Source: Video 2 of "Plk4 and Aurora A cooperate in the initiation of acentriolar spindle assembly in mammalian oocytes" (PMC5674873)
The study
The authors film live mouse oocytes as they resume meiosis I after prophase arrest. They use small-molecule kinase inhibitors, inhibitor-resistant kinase mutants and Ran mutants to ask what controls early microtubule growth.

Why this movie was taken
It tests the role of the kinase Aurora A. Three rows, labelled in the frames: control; oocyte in Aurora A inhibitor 1 (AurA Inh.1; 1 µM in the figure legends); and inhibitor plus expression of G229L, an Aurora A mutant designed to resist the drug. Oocytes were injected with mRNA for EGFP-EB3 (green; microtubule plus-tip protein, marks growing microtubules) and histone H2B-mRFP (red; chromosomes). Left column: merge; right column: apparently EGFP-EB3 alone, inverted so that signal is dark. Spinning disk confocal, 20 planes 3 µm apart, every 15 min. Printed clock is hours:minutes, 00:00 to 04:00; 00:00 is nuclear envelope breakdown, set by the first EB3 signal inside the nucleus. No scale bar seen.

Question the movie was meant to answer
Does inhibiting Aurora A change when, how fast or how much the microtubule area grows after nuclear envelope breakdown, and does the drug-resistant mutant alter this?

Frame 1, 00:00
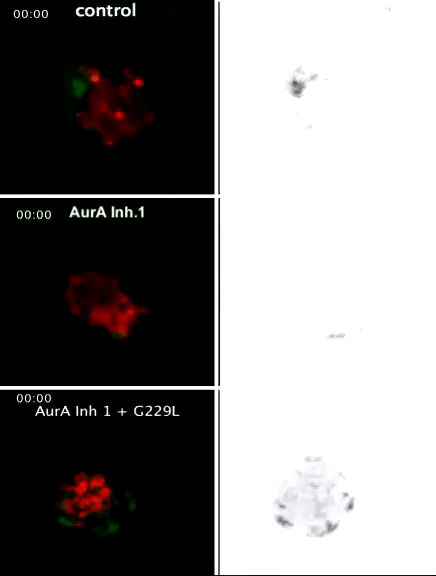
A mouse oocyte must build its first meiotic spindle without centrioles. It relies instead on acentriolar microtubule-organizing centers (aMTOCs), clumps of pericentriolar material, and on the chromosomes, around which Ran-GTP releases assembly factors. In other work, Aurora A sits on aMTOCs and is needed to fragment them after envelope breakdown [PMC8102010]; TPX2, its activator, is needed to phosphorylate the microtubule-stabilizing protein TACC3 there [PMC2556383]. Here the drug tests whether early growth needs that activity, and the resistant G229L kinase tests whether any defect is really due to Aurora A loss.

All three oocytes are set at nuclear envelope breakdown, before any spindle exists, but their chromatin differs. In the control, H2B is still mostly diffuse and EB3 gathers in one compact focus beside it, with a few fainter spots, so growing plus ends are concentrated at what is probably a perinuclear aMTOC. The inhibited oocyte also has loosely packed chromatin, with only a faint sliver of EB3 at its edge. The G229L oocyte already has compact, partly separate chromosomes, set to one side of a rounded, nucleus-sized area. Several EB3 foci ring that area, and weak EB3 fills it, which could be soluble EB3 entering the nucleus or sparse microtubules.

The G229L oocyte may therefore be further past breakdown than its clock says. EB3 expression and 15-min sampling could also contribute. Because first EB3 signal defines time zero, this alignment can compare later growth but not absolute onset.

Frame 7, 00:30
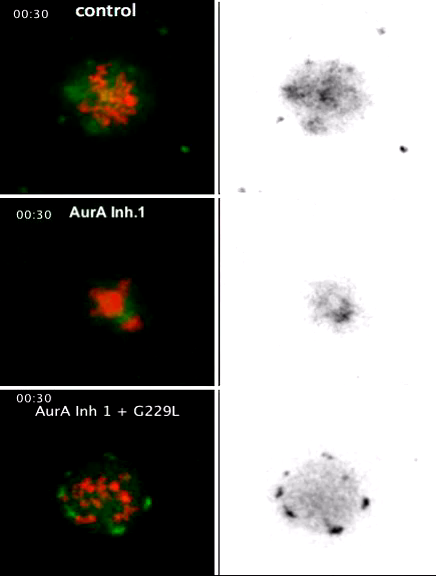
Microtubule growth has moved from isolated foci into the chromosome region in the control, and Aurora A inhibition reduces its extent without preventing it. In the control, EB3 stays mostly in small patches beside the chromatin until 00:15, then by 00:30 fills a broad cloud around and among the condensing chromosomes. Ran-GTP-driven nucleation near chromatin probably adds to aMTOC output here; the separate EB3 spots farther out are probably cytoplasmic aMTOCs.

The inhibited oocyte strengthens its single focus by 00:15, then forms a much smaller, mostly weak cloud around tightly clumped chromosomes. Some nucleation therefore persists, through chromatin-driven assembly or residual kinase activity, and too few microtubules may be pushing the chromosomes apart.

With G229L, the foci sharpen at the rim while chromosomes spread through the weakly EB3-filled interior. The large EB3 area is consistent with rescue, but the even interior could still include soluble EB3, so area alone may overstate polymer.

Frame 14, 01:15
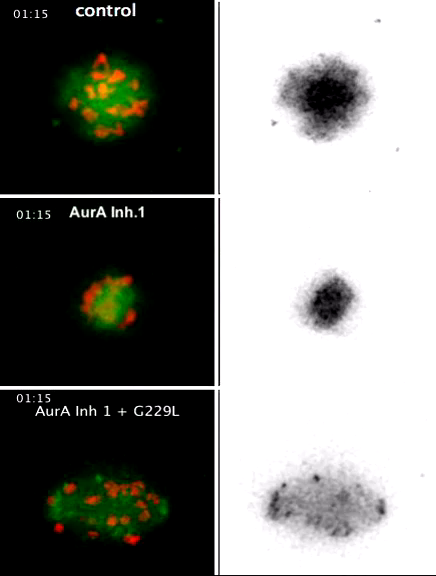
All three oocytes are now turning scattered growth into a microtubule mass, but the inhibited one stays at about half the control's area. In the control, the ball grows denser much more than wider, so new microtubules are probably nucleated mainly within the existing array. Its chromosomes separate and spread through the ball, with no poles yet.

The inhibited oocyte lags. Its weak cloud nearly doubles in area by 01:00 and then stops widening, while growing plus ends pack into a compact core, mostly after 00:45. Its chromosome clump opens into a partial shell around that core, as if microtubule shortage had held the chromosomes together; oocytes lacking Aurora A likewise resolve their chromosomes late [PMC8102010]. Nucleation can therefore partly catch up, but on a smaller footprint.

With G229L, the array elongates steadily, by about a third without widening. Its strongest foci end up mainly at opposite ends, and chromosomes line much of its edge. Probable aMTOC sorting, perhaps driven by kinesin-5, makes real polymer in the weak interior more likely than before. Bipolarity ahead of this control need not mean excess kinase, since another control oocyte of this study is already elongated by 00:30 and the G229L clock may start late; EB3 brightness across oocytes also depends on expression.

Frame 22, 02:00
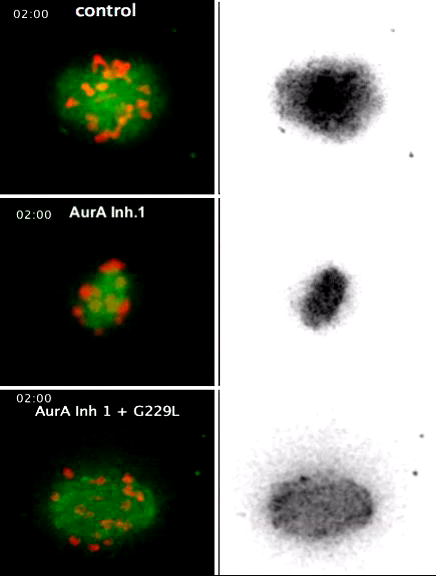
Aurora A inhibition now limits the size of the microtubule array more clearly than its ability to take shape. The control array stretches along one axis by about a fifth while its width hardly changes, mostly by 01:45. This is probably early antiparallel sliding by kinesin-5, helped by continued nucleation in the dense core. Its chromosomes lie more toward the edge, but are not aligned, and no focused poles show.

The inhibited oocyte also draws its compact core into a small, oblique oval by 01:45, then changes little. Motors can therefore still organize the few microtubules present, but there is little net growth. Its chromosomes form separate clumps, one at an end of the array.

The G229L array becomes rounder: it widens by about a fifth and shortens by somewhat less than a tenth, mostly after 01:30, while its EB3 becomes denser and more even. Faint streaks favour real polymer inside. Tilting alone would shorten the array without widening it, so new microtubules are probably adding along its flanks. Its end foci stand out less, so its early bipolarity has not matured into focused poles. Another control oocyte of this study also elongates early and then becomes shorter and wider, so this need not reflect the drug or the mutant. The growing surrounding haze may be soluble EB3.

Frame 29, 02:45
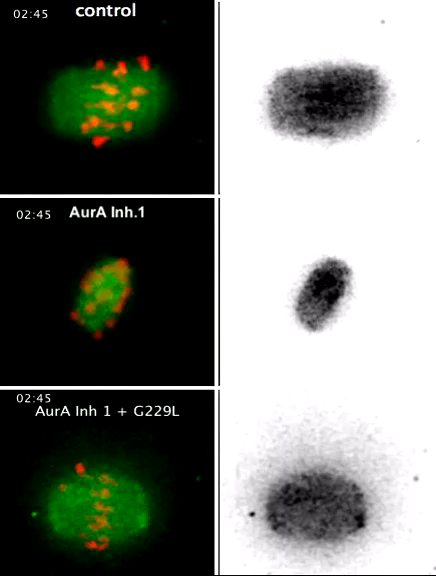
Control and G229L oocytes now turn their arrays into working bipolar spindles that gather chromosomes at the middle, while the inhibited oocyte elongates without a plate. The control array lengthens by nearly a fifth and narrows slightly into a broad-ended barrel. Its chromosomes leave the periphery, forming a loose central band by 02:30, with stragglers joining by 02:45. Several bivalents are then drawn out along the axis, suggesting opposing pulls through early kinetochore attachments or motor forces along their arms.

The inhibited array lengthens by about the same proportion, mostly by 02:45, but from a much smaller start. Sliding therefore still works on its few microtubules. Its end clump loosens, but chromosomes remain along the sides and ends as well as within the array, so axis formation alone does not bring congression. Too few microtubules, or poor motor or attachment function, may be the reason.

With G229L, chromosomes move from scattered positions into the tightest plate, mostly after 02:15, leaving a couple of stragglers. This alignment makes functional rescue more convincing than EB3 area did. The array shortens and widens slightly as EB3 rises; a strong focus at one end is probably aMTOC material.

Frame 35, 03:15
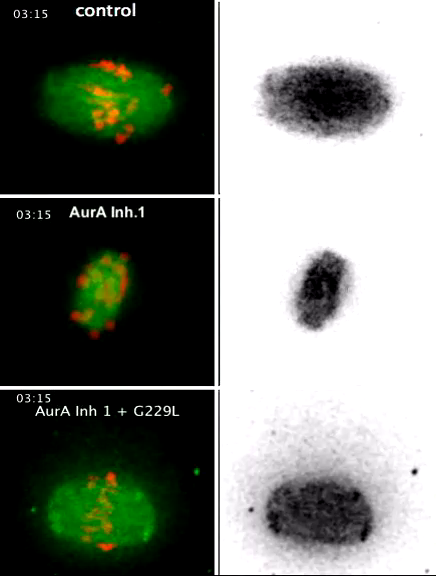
Control and G229L spindles are lengthening and building poles, while the inhibited array gains area but stays short. The control barrel grows by somewhat under a tenth along its axis without widening, and its blunt ends begin to taper by 03:00. This fits continued sliding plus early pole focusing, probably by dynein and NuMA. Most bivalents stay near the middle, some still stretched, but one lies off the band at 03:00 and is at one end by 03:15. It is probably pulled poleward by attachments still being corrected, so congression is not yet stable.

With G229L, the array lengthens slightly at nearly constant width, reversing part of its earlier shortening. Bright EB3 foci now mark both broad ends, consistent with aMTOC material being sorted to the poles. The outlying chromosomes join the plate, which becomes slightly more staggered.

The inhibited array enlarges by nearly a fifth, almost all by 03:00, and more in width than in length, then holds. Polymer is therefore still being added, but it is not turned into a longer spindle. The array also swings slightly. Its chromosomes shift locally but still form no plate, which makes a simple shortage of time a less likely cause of failed congression.

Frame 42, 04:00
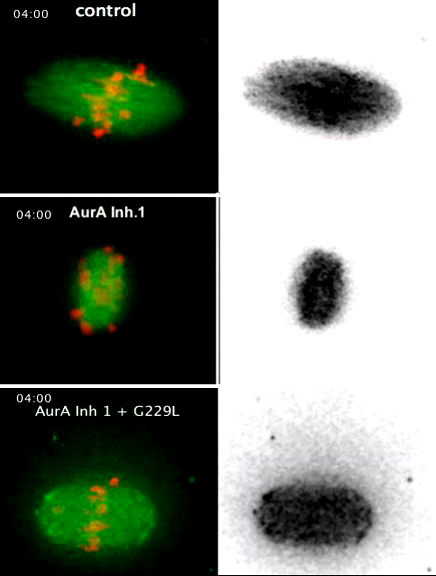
The control spindle is maturing into a longer, pole-focused structure that can recover a stray chromosome. It lengthens by a little over a tenth and narrows by about a tenth, and one end tapers strongly by 04:00, as expected if antiparallel sliding and minus-end focusing work together. The chromosome that had reached the end moves back along the spindle edge and by 04:00 lies against the outer end of the now tilted central band, still off-centre. CENP-E transport or re-attachment may carry it, so its poleward excursion was largely reversible.

With G229L, the spindle lengthens by somewhat under a tenth and its plate tightens. Its ends stay broad, with EB3 foci distributed along them, so aMTOC material is probably polar but not gathered. A weak H2B spot near one end suggests congression may still be incomplete.

The inhibited array rotates slightly and its EB3 evens out. It widens by about a tenth without lengthening, and remains about half the control's length, with chromosomes at its ends and sides and a group mid-array, but no plate. Its elongation has thus stalled through 04:00 while a little polymer may still be added. Rescue ties this deficit to Aurora A, though with one oocyte per condition.

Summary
Without centrioles, the mouse oocyte builds its meiosis I spindle from microtubules nucleated at aMTOCs and probably around chromosomes through Ran-GTP. Motors then sort this mass into two poles. In the control, EB3 growth spreads from one perinuclear focus (00:00) through the chromosome region by 00:30 and forms a dense ball by 01:15. The ball elongates by 02:00. Chromosomes gather into a loose central band by 02:45, and the spindle lengthens and tapers by 04:00. One bivalent reaches an end at 03:15 and is back against the edge of the band by 04:00.

With Aurora A inhibited, growth starts weakly and becomes a compact core by 01:15. That core turns into a small oval, elongates to 02:45 and gains area to about 03:00, but is only about half the control's length at 04:00, with no plate. The G229L oocyte begins with several foci and already compact chromosomes, elongates by 01:15, becomes rounder by 02:00, forms a plate by 02:45 and has a broad-ended spindle by 04:00. Aurora A activity therefore seems to support array expansion and, directly or indirectly, congression. This agrees with oocytes lacking Aurora A, whose chromosomes resolve late and whose spindles, when bipolar, are short [PMC8102010].

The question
The movie answers this partly. Inhibition clearly reduces how much the microtubule area grows: the inhibited array covers well under half the control's area at 00:30, about half or less at 01:15, and about 45% at 04:00, assuming equal magnification. Early growth is slower too, with the dense core forming after 00:45. Most of the area deficit is set in the first half hour to hour: from 01:15 to 04:00 both arrays gain at least half again in area, roughly in proportion, although the inhibited one lengthens by only about half as much for its size. Onset cannot be judged, because the first nuclear EB3 signal defines time zero and sampling is every 15 minutes. G229L restores a large array (near control area from 01:15, nearly 90% of it at 04:00) and a plate (02:45 onward), supporting Aurora A as the relevant target. Its early speed is less certain, since soluble EB3 may contribute and its condensed chromosomes suggest a late time zero. One oocyte per condition gives no measure of variation here, but another inhibited oocyte in the study's Video 4 also stays small, at about a third of its control's area at 02:00.

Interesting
1. The inhibited array acquires an axis and dense EB3, and from 02:00 to 02:45 lengthens in the same proportion as the control, yet stays small and without a plate. Later it widens rather than lengthens. Motor sorting may need less Aurora A activity than expansion or congression does. I am fairly sure of the pattern, but not of its cause. Graded inhibitor doses, late addition or washout, and cold-stable kinetochore-fibre staining would separate microtubule shortage from attachment defects.

2. The G229L spindle elongates before this control and keeps distinct EB3 foci along broad ends, whereas this control tapers without such foci. Excess kinase may multiply aMTOCs or block their merging. Confidence is low: a control in Video 3 also elongates early, then shortens and widens, so early bipolarity lies within control variation. EB3 expression and a late time zero are further explanations. Titrating G229L and wild-type Aurora A without drug, with a pericentrin or CEP192 marker, would test it.

3. The control chromosome's poleward excursion and return (03:15 to 04:00) suggests that attachments are corrected while the spindle elongates. Confidence is moderate, given the 15-minute gaps. Faster kinetochore tracking, with and without CENP-E or Aurora B/C inhibition, would test this.

